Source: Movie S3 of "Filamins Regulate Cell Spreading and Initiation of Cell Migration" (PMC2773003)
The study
The authors reduce filamins (FLNa, FLNb, FLNc; actin-crosslinking proteins that also bind receptors and signalling proteins) in cultured human cells, by shRNA or by triggered degradation, and ask what this does to spreading and random migration.

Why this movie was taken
It compares two HT1080 human fibrosarcoma lines in one dish: FLNaKD (FLNa knocked down) and FLNabKD (FLNa and FLNb both knocked down). The cells were mixed and seeded on plates coated with 5 µg/ml fibronectin; unattached cells were washed off after 10 min, and imaging began 1 h after plating. Single-panel phase contrast, 10× objective, no fluorescent marker during the time lapse; 1 frame per 5 min for 5 h, with a printed clock running from 0 to 300 min. Afterwards the cells were fixed and stained for FLNb to tell the lines apart. White outlines in the last frame mark FLNabKD cells; the caption also mentions an outlined immunofluorescence image, which may follow at the end. Scale bar 20 µm according to the caption.

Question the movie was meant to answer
How do the outlined FLNabKD cells compare with the FLNaKD cells in shape, spread area and movement over the recording?

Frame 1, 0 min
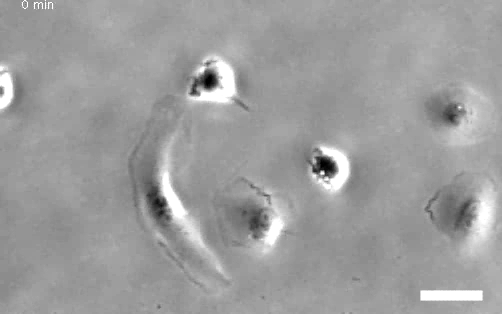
These HT1080 fibrosarcoma cells are about an hour into settling on fibronectin. Normally, integrins bind this matrix and recruit talin and other adaptors, while Arp2/3-driven actin assembly pushes out a thin lamellipodium. The new adhesions hold that advance, and myosin contraction later polarises the cell so that it can crawl. Filamins crosslink actin into networks and bind integrin tails and Rho-family regulators, so they could influence both the mechanics and the signalling of spreading. Every cell here lacks most of its FLNa; the experiment asks what further loss of FLNb does, and so whether FLNb has been covering for FLNa.

The cells are at very different stages, although washing at 10 min means they all attached within a short window. Two cells near the centre, and one cut off at the edge, are still thick and rounded, with strong phase halos; the upper one has put out a short, thin process. Three others have flattened into broad, roughly discoid shapes around a thicker nuclear region, and dark, jagged lines on two of them are probably membrane ruffles or folded edges. One cell is already a long crescent with a thin lamella along its convex side, suggesting polarity. Slow spreading could reflect FLNb loss or ordinary variation; genotype cannot yet be assigned.

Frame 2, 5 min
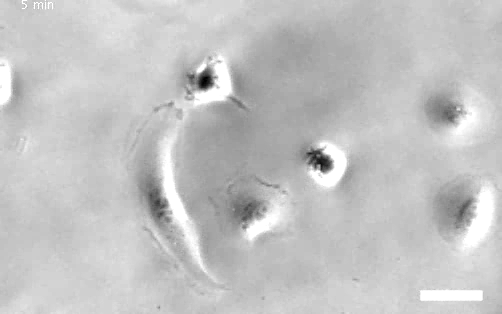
The flattened cells are remodelling their edges within minutes, while the rounded cells stay round. In the spread cell at the centre, the jagged fold has become a smoother arc farther along the same margin, and another short fold has appeared beside it. The cell's body has shifted about 4 µm toward this folded edge, and its thick flank stays on the side away from the fold. This fits ruffling, in which actin-driven lamellipodium that fails to hold onto fibronectin lifts and folds back, with contraction probably helping to bring the body up behind it. On the crescent cell, dark folds now mark the upper end of its convex lamella, while its concave side stays smooth, supporting the polarity suggested earlier. The lower cell of the spread pair has lost its fold, so such structures can be short-lived.

The isolated round cell shows short, irregular projections on one side, and its upper neighbour keeps its process at about the same length. Both are active at the surface without gaining visible spread area, but five minutes cannot separate a filamin defect from a delay.

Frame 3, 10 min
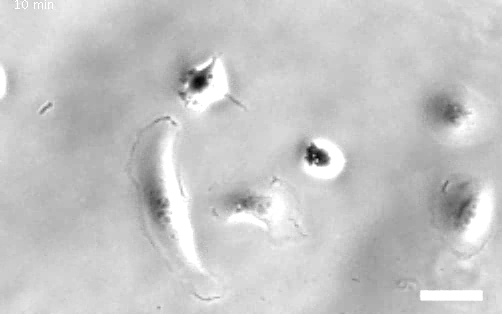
The central spread cell is redistributing its protrusion instead of simply enlarging as a disc. The long fold on its upper margin has gone, and a thin, faint-edged lamella now reaches several micrometres farther on the side away from the crescent cell, with small folds at its rim. Its lower margin has become a smooth, concave arc. Actin assembly has probably shifted to a new sector, where adhesions are holding it better, while contraction pulls the unsupported edge inward between anchored points. This could be the start of polarisation, or just another fluctuation.

The crescent cell has folds at both tips of its convex lamella, so both ends are active. A short dark line now also marks its concave side, which is therefore not entirely quiet. The lower cell of the spread pair has formed a new fold, confirming rapid turnover.

Both rounded cells still change surface texture without flattening; the upper one is more angular and keeps its process. Genotype remains unknown.

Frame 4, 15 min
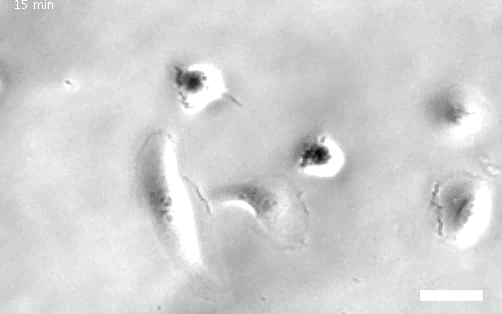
The crescent cell is shifting protrusion away from its tips and toward its concave side, which weakens the earlier reading of a settled convex front. A long ruffle or folded edge now lies several micrometres beyond the thick concave flank, where there was only a short line before, while the folds at both tips have gone and the upper tip has drawn back about 4 µm. Competing lamellipodia probably draw on shared actin and membrane, so one can grow as others collapse.

The central spread cell looks more polarised: its smooth concave margin has bowed inward by about 4 µm and its nuclear region has followed the broad lamella by about 2 µm. Myosin-driven contraction between anchored ends probably produces that arc.

The lower cell of the spread pair has a jagged fold along much of one side, so ruffling there is extensive. Both rounded cells remain compact; the upper has lost its angular corner but keeps its process, so its shape change was transient.

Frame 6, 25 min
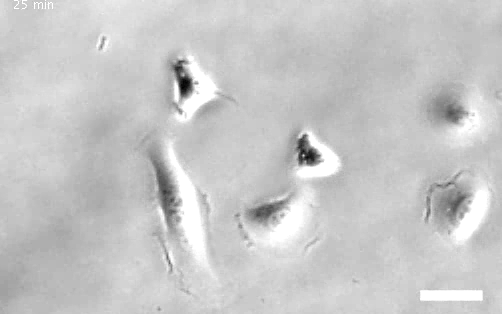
The central spread cell has reversed its protrusive axis. The arm toward the crescent cell withdrew within five minutes, and the concave margin then filled with a broad lamella that has ruffles at both ends. The opposite margin is now the smooth, inward-bowed edge, and the nuclear region has moved about 5 µm toward the new lamella. The earlier polarity was therefore provisional: probably one anchored arm let go, and tension and Rac-driven actin assembly redistributed.

The crescent cell is straightening into a spindle. Its upper convex lamella has collapsed, leaving faint strands at that tip, and the ruffle on its concave side has shrunk back, while new folds extend along and beyond its lower end.

Both compact cells are now triangular, the isolated one after first drawing out a point. They are probably pulling between a few discrete adhesions, still without much spread lamella. The lower cell of the pair keeps remaking its ruffle, now a longer continuous fold, without travelling.

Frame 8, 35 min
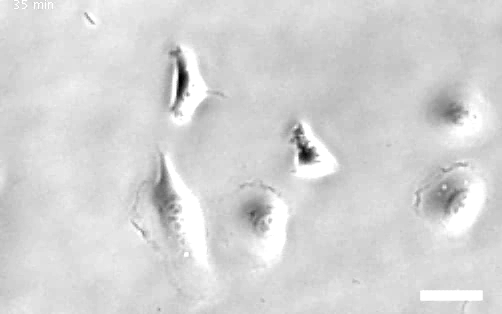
The crescent cell is building a new front on its originally convex flank. The folds near its lower end first moved outward, then a lamella filled in higher up, and its ruffled edge now stands roughly 8 µm from the cell body. Over the same ten minutes the opposite ruffle vanished and the upper end narrowed to a point and drew back, probably as its adhesions gave way under myosin tension. The spindle shape was therefore transitional.

The central spread cell has changed axis again. Lamella spread around the side facing the crescent cell while the opposite arm persisted; the arm then withdrew about 10 µm and ruffles filled the bowed margin. Its nuclear region moved about 4 µm away from the retracting side, so protrusion is vigorous but direction is not yet held.

The compact cells are lengthening rather than flattening. The isolated one briefly extended a second point that partly withdrew, suggesting weak anchorage there. The lower cell of the pair pushed its ruffled rim out a few micrometres; its neighbour barely changed.

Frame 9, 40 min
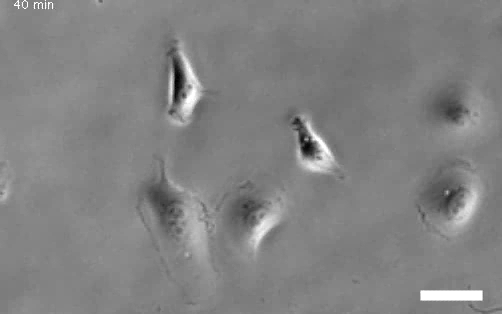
The crescent cell now protrudes on both long flanks. Its thick side facing the central cell has flattened into lamella with a jagged ruffle, while the opposite lamella has a smoother, continuous edge and its upper part has drawn back about 2 µm. The front noted at 35 min is therefore not exclusive. The upper end remains a thin strand, probably a tail held by residual adhesions. Overall contrast fell, so I rely on edge positions, not weaker halos.

The central spread cell is holding its new axis for the moment. Its ruffles extend around the upper rim, and its opposite flank has caved in by roughly 6 µm to a smooth arc ending in a point, probably through contraction between anchored ends. The two cells' ruffles nearly meet, but contact is unclear.

The isolated compact cell is becoming a spindle, losing one corner and drawing out another. Its upper neighbour has lengthened slightly as its side process shortened. The lower cell of the pair has moved its clearest ruffle around the margin.

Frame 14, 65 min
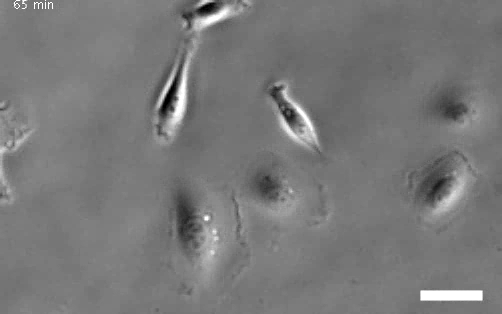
The cells are separating into two behaviours: the compact ones crawl as narrow spindles, while the central and crescent cells keep redirecting broad lamellae. The isolated spindle moved about 10 µm with its small ruffling end leading and a tapered tail trailing, so limited spreading does not prevent movement. The upper compact cell lost its side process and stretched from about 26 to 35 µm between a ruffling lower end and a thin end reaching a newly arrived cell.

The crescent cell's outer flank withdrew about 10 µm, mostly within ten minutes; its tail strand then disappeared and lamella grew toward the central cell. Phase-bright vesicles appeared near its ruffles, perhaps macropinosomes.

The central cell swung its bowed margin round, keeping only an arm touching or overlapping the crescent cell. That arm thinned and released as lamella spread on the far side, and the nuclear region followed by about 10 µm. This resembles contact inhibition, but the crescent cell still advanced, so repulsion was not mutual. Within the pair, the lower cell kept remaking its ruffles and its body crept about 5–6 µm in their direction, now roughly 11 µm from where it began, while its partner stayed put. Genotypes remain unknown.

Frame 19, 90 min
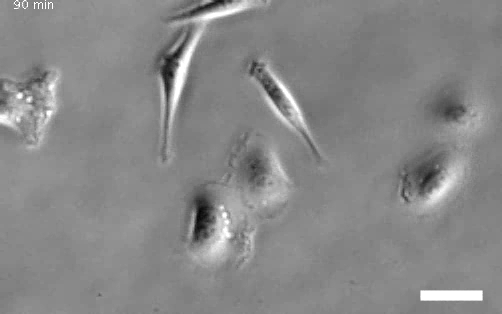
The spindle cells are stretching because their ends and bodies move out of step. The isolated one advanced its ruffling tip about 10 µm while its tail stayed put, lengthening from roughly 29 to 38 µm, so rear release is probably limiting its travel. In its upper neighbour, the body shifted about 13 µm toward the adjoining cell while the once-thick lower end became a thin, extended process. The ruffling there at 65 min therefore did not establish a lasting front.

The central cell drew its lower margin into an arc and briefly held a pointed arm away from the crescent cell. After 80 min it ruffled on the crescent-facing side, the arm withdrew, and the nuclear region followed by about 6 µm. This return to apparent contact weakens my contact-inhibition reading. The crescent cell abruptly pulled in its outer flank and lower lamella between 80 and 85 min, probably by adhesion release and contraction, while keeping its inner ruffles and vesicles. The lower paired cell is migrating slowly under its circulating folds: its body moved another 4–5 µm away from its starting side at about 0.2 µm/min, with no lasting tail and no single fixed ruffle.

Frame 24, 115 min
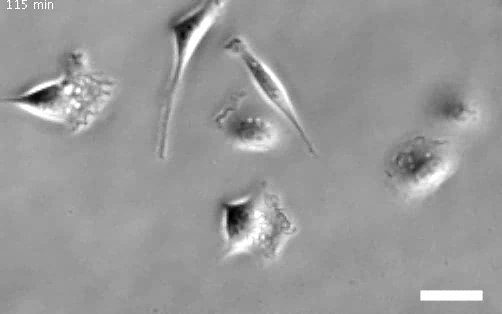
Broad-lamella cells can also travel persistently, so my 65 min split between crawling spindles and redirecting flat cells was too simple. A cell entering from the field edge advanced its ruffled front about 18 µm, trailing a thick body and thin tail, so protrusion and rear retraction seem coupled. The crescent cell likewise moved its front and nuclear region about 10–14 µm away from its thick flank. Its rear flared briefly at 100 min, then tightened into concave arcs, probably under myosin tension. Both cells carry many phase-bright vesicles behind their ruffles. The lower paired cell moved a further 5–7 µm in its established direction.

The central cell withdrew its lower lamella and separated from the crescent cell. Its ruffles then reached the spindle's tail region at 110 min, before switching to the opposite upper side.

The isolated spindle's tip advanced another 9 µm against 2–3 µm at its tail, stretching it to about 44 µm and supporting slow rear release. Its neighbour's body moved about 12 µm while the lower process stayed anchored, so for now that process trails as a tail.

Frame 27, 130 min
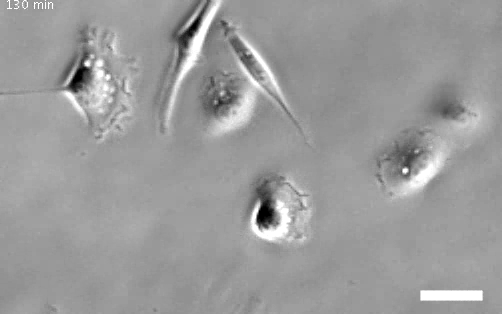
Rear release now dominates, and it differs between cells. The crescent cell's upper rear corner was lost by 120 min, leaving one pointed tail; between 125 and 130 min that tail let go and the rear rounded into a thick, bright body about 9 µm farther forward. Its front gained only about 5 µm, so the cell shortened. Accumulated myosin tension probably overcame the last rear adhesions.

The cell from the field edge instead pulled its body about 13 µm forward and left its tail as a long thread, still attached, while its ruffled lamella fanned from roughly 25 to 37 µm wide. The upper spindle's lower process held until 120 min, then withdrew about 8 µm and thickened, so that anchorage is giving way. The isolated spindle still stretches, to about 49 µm, its tip advancing faster than its tail.

The central cell kept ruffling on its new side, and its nuclear region followed by about 12 µm, a more sustained run than its earlier reversals. The lower paired cell remodels its rim while still creeping forward, about 3 µm here and roughly 25 µm from where it began.

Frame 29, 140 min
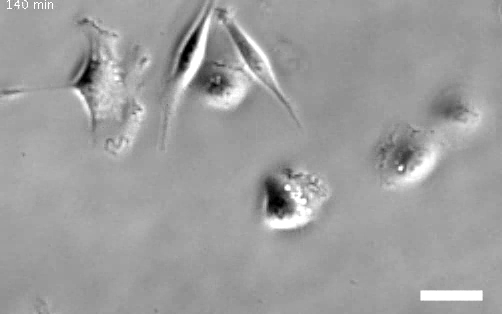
Rear release has now reached the isolated spindle: its tail slid about 6 µm forward while its tip gained 3–4 µm, so the cell shortened slightly after its long stretch. Stored tension probably now exceeds its rear adhesions. The upper spindle does the opposite: its lower process re-extended about 5 µm by 135 min and then held, as the body slid back toward it. My 130 min reading that this anchorage was giving way was premature; the process can regrow.

The central cell briefly spread a thin, folded lamella on its lower side at 135 min, then lost it as the lower margin withdrew about 9 µm. Its nuclear region moved about 5 µm into the gap between the spindles, continuing its run toward the still-ruffling upper rim.

The crescent cell moved its body and front together by about 6 µm, its rear less rounded, so movement resumed after tail release. The field-edge cell fanned to roughly 42 µm, but its front split into separate ruffling sectors while its body gained only 2–3 µm.

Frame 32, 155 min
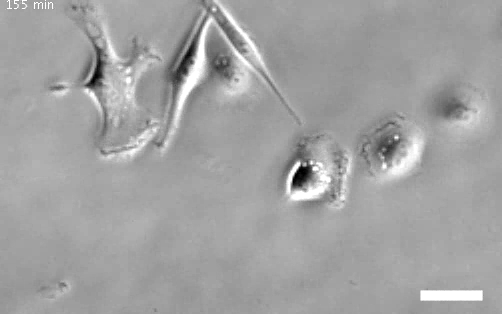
The field-edge cell has finally released its rear. The end of its long tail withdrew about 15 µm, at a fairly steady 1 µm/min, while its body advanced only about 4 µm, so the tail probably slid or peeled under tension. Its lamella is now split into three ruffling arms with concave edges between them, and the lowest nearly meets the upper spindle.

The upper spindle's body slid about 6 µm into its lower process, which thickened while its tip held, so the process that trailed at 115 min is probably becoming the front and the cell's polarity is reversing. The isolated spindle's tail holds again as its tip leaves the field.

The crescent cell repeated its stretch-and-release cycle: its rear drew to a point, then retracted about 7 µm after 150 min as fresh ruffles fanned forward. The central cell lost its clear ruffles, but its nuclear region still moved about 6 µm between the spindles. The lower paired cell continues its slow, directed migration, moving about 5 µm with ruffles on its leading side. It is now more than 30 µm from its starting point and well separated from its partner, which has not moved.

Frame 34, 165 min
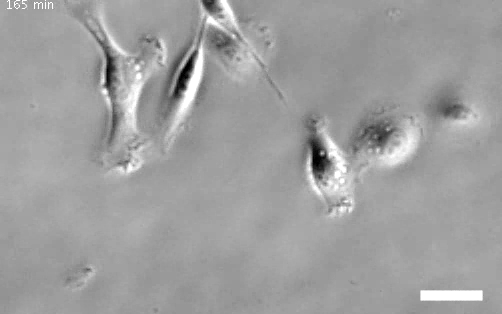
The field-edge cell has completed its rear retraction, pulling in the remaining 14 µm of tail by 160 min, about three times faster than before, as expected when the last strong adhesion fails. It has since narrowed into a column with separate ruffling ends, so release has not given it one front. The isolated spindle's tail is sliding forward too, about 9 µm in ten minutes and somewhat faster in the second five, so its hold at 155 min was brief.

The central cell is crossing that spindle: its nuclear region moved about 7 µm onward and its ruffles reappear beyond the spindle's tail, probably from a lamella passing beneath. This argues further against simple contact inhibition.

The crescent cell lost its broad fan as its edge met or nearly met the lower paired cell, which extended a flat process toward it. It now ruffles at two opposite ends, with its body shifted about 8 µm; contact may have split its front, but it divided its protrusion earlier without contact.

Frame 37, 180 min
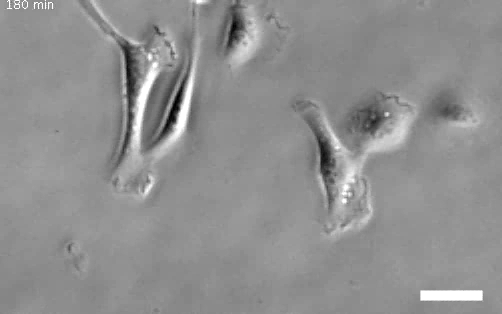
The isolated spindle has finally broken its rear anchorage. Its tail slid about 6 µm by 170 min, then more than 30 µm withdrew out of the field by 175 min, probably because the last adhesions failed under tension, like the abrupt end of the field-edge cell's retraction. The central cell was not visibly dragged along: its nuclear region moved about 7 µm away and its ruffled lamella persisted, which fits having crossed beneath the tail without adhering firmly to it.

The upper spindle now leads with its formerly thin lower end. Its body advanced about 9 µm, leaving a lengthening thread behind, which supports the reversal suggested at 155 min. Its ruffling tip met the field-edge cell at 170 min and then smoothed, while that cell kept ruffling and advanced about 8 µm.

The crescent cell stretched from about 32 to 44 µm as both ends extended, with the broader fan below. The lower paired cell stays linked to it by a narrowing process but ruffles mainly on its far side, perhaps a local contact response.

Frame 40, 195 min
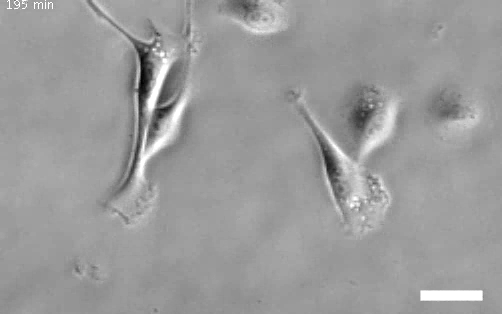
Cell-cell contact is being absorbed into ongoing movement here. The upper spindle's body has moved about 7 µm toward its lower end and broadened toward the field-edge cell, so the two now lie flank to flank and the gap between them is closing from below. A small ruffle on its outer flank lasted only through 185 and 190 min. The field-edge cell still advanced its lower front about 10 µm, as its upper ruffle shrank and a faint lamella seemed to reach the spindle's thread. Thus contact does not halt either cell.

The crescent cell is settling into one front: its lower fan widened about 6 µm outward, while its opposite end narrowed to a thin process with a small knob, stretching the cell to about 52 µm. Its many bright vesicles are probably macropinosomes, but uptake is not shown.

The lower paired cell lost its long ruffle and narrowed while still linked. Its long-quiet partner formed small folds along its rim at 190 min; its thin margin was already about as wide at the start, so this is renewed edge activity, not new spreading. The central cell pulled in its lower tip, faster after 190 min, as it moved toward the field edge.

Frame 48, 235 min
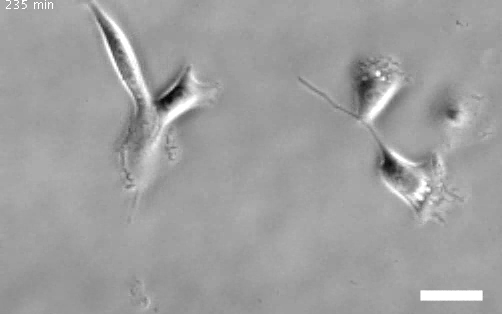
The crescent cell is now crawling persistently. Its front advanced about 23 µm and its body about 18 µm at a fairly steady pace, while the knobbed tail thinned to a long thread and its tip barely moved. Protrusion and contraction are thus working well, and rear release lags again. The thread kinks where the lower paired cell meets it, so that cell is probably attached and pulling. From about 205 min the paired cell built a ruffled front on its opposite side, became a wedge and moved its body about 9 µm away from the thread, fitting a local contact response. Its partner folded parts of its outer rim at 200–205 min but neither moved nor enlarged, so this brief ruffling did not become migration.

The field-edge cell extended its lower front by about 8 µm until 210 min, but it then stalled and shrank to a fading strand. By 230 min lamellae opened higher up, of uncertain ownership, as its upper ruffles collapsed and its body shifted away. The upper spindle lost its thread and moved back about 10 µm into a short polygon, so the lower-end polarity I described at 180 min did not last. The central cell has left the field.

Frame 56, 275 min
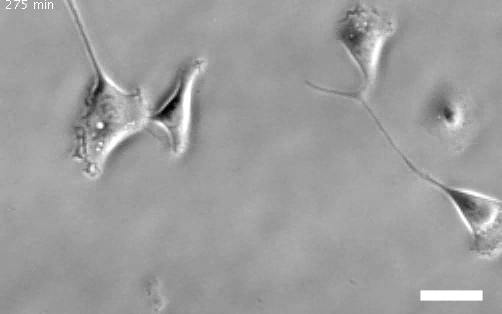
The long cell beside the polygonal one has moved its body into its new front. The field-edge cell's strand withdrew after 240 min and a thin lamella fanned between two ruffled edges; between 260 and 270 min the thick body slid roughly 18 µm into it, leaving a narrow process behind. Contraction probably drove the body forward once the fan was anchored. This largely settles the ownership left open at 235 min, although the fan's far side, withdrawn by 260 min, may have belonged to the polygonal cell. That neighbour lost one upper process and built a lower arm, becoming a concave triangle still touching the fan.

The crescent cell travelled about 27 µm, its front leaving the field, while its thread lengthened from about 35 to 58 µm with its tip nearly fixed. Rear release, not protrusion, is still what lags. The paired cell moved about 15 µm the other way and bent the thread some 6 µm toward itself, strengthening the case for attachment and pulling.

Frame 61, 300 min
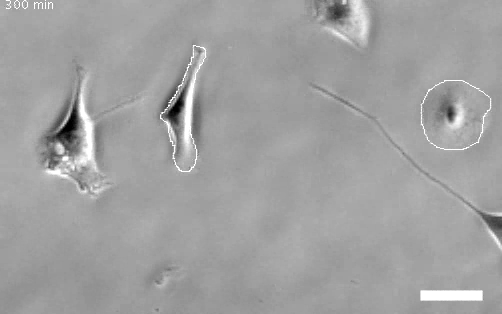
The outlines identify the polygonal cell and the paired cell's quiet partner as FLNabKD, and the closing FLNb stain, also marked 300 min, agrees: both show only weak signal around the nucleus, while the field-edge and paired cells and the crescent cell's thread stain strongly. Those three cells are therefore FLNaKD. The first FLNabKD cell, now a smooth spindle about 41 µm long, was not immobile: its body covered very roughly 70–95 µm but shuttled, ending about 16 µm from its start, whereas the paired cell turned a similar path into roughly 80 µm. The second stayed nearly fixed as a 22 µm disc with a very thin margin. FLNaKD cells ruffled strongly, repolarised and eventually moved. That fits FLNb partly covering for FLNa, perhaps in holding direction, but two differently shaped cells cannot establish it. The disc covers about 400 µm², like the field-edge cell, and the spindle about 250 µm², so no consistent spread-area effect appears; those that left remain unassigned. One FLNabKD cell began flat, so early roundness was no genotype marker.

By 285 min the field-edge cell had separated from the spindle, leaving a thin fibre, and by 295 min had pulled in its long process, probably after adhesions failed. The paired cell bent the crescent cell's thread about 4 µm further, then released it; the thread straightened by 300 min, supporting attachment and pulling.

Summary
These cells move by coupling actin-driven protrusion to fibronectin adhesion, myosin-driven contraction and rear release; only protrusion, shape change and release are visible here. At 0 min some cells were compact and others already flat. During the first 40 min the flat crescent and central cells repeatedly switched fronts, while the compact cells drew out points and became spindles. The lower paired cell, later identified as FLNaKD, instead crept steadily in one direction from the start, over 30 µm by 155 min. From about 65 to 175 min, stretching and tail retraction dominated elsewhere: the crescent cell let go at 125–130 min, the field-edge cell at 155–160 min and the isolated spindle at 170–175 min. Cell contacts then multiplied without generally stopping movement. The crescent cell crawled persistently from about 195 min, drawing out a thread about 70 µm long by 300 min. The upper spindle, FLNabKD, shuttled between its ends. The other FLNabKD cell stayed in place as a thin disc about as wide at the start as at the end. Probably the persistence of a front, together with anchorage and release, set how far each cell went.

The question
The movie answers partly. The final FLNb stain supports the outlines: signal is strong in the field-edge and paired cells and the crescent cell's thread, and very weak in the two outlined cells. By 300 min the FLNabKD cells had shifted about 16 and 1 µm net, against roughly 80 µm for the paired FLNaKD cell and over 100 µm for the crescent cell. The FLNabKD spindle was nevertheless motile: its path, very roughly 70–95 µm, was of the same order as the paired cell's, so it lacked persistence more than movement, whereas the disc hardly moved at all. The field-edge FLNaKD cell also ended only about 14 µm from its 115 min position after travelling out and back, so net displacement overstates the separation. Final areas were about 400 µm² (disc), 250 µm² (spindle) and 400 µm² (field-edge FLNaKD cell), so no consistent spread-area difference is shown. Two outlined cells and two unassigned departures cannot settle a genotype effect. Lengths use the printed bar; nuclei have similar pixel sizes in the companion HT1080 movies, where the bar is half as long, so absolute lengths may be twofold (and areas fourfold) too small, without changing comparisons within this movie.

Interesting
Tail release is episodic. FLNaKD cells stretched and then retracted abruptly, and the crescent cell's last tail persisted to 300 min. Rear adhesion turnover may limit their travel. An FLNb-positive control cell in the companion FLNbKD movie also drew out a lasting tail (195–300 min), so tails are not specific to filamin loss. Confidence is high for the pattern, low for a filamin cause; paxillin imaging, traction force microscopy and FLNa rescue would test it.

Phase-bright vesicles cluster behind ruffles in the field-edge and crescent FLNaKD cells (115, 180 min), but are not prominent in the outlined cells. Ruffling may feed macropinocytosis. A simple effect of FLNb loss is doubtful: in other work on HT1080 cells, FLNa knockdown lowered dextran uptake by macropinocytosis and FLNb knockdown raised it (PMC10461817). The few vesicles here may instead follow from weak ruffling, or from losing both filamins. Confidence is moderate for the association, low for uptake or genotype; fluorescent dextran uptake in FLNaKD, FLNbKD and FLNabKD cells, with rescue, would tell.

Contact responses vary. The central cell crossed the spindle's tail, whereas the paired cell ruffled away from contact and bent the crescent cell's thread before releasing it between 295 and 300 min. Mechanical attachment is likely, its molecular basis unknown. Cadherin staining, membrane labels and laser cutting of the thread would distinguish adhesion, tension and simple overlap.

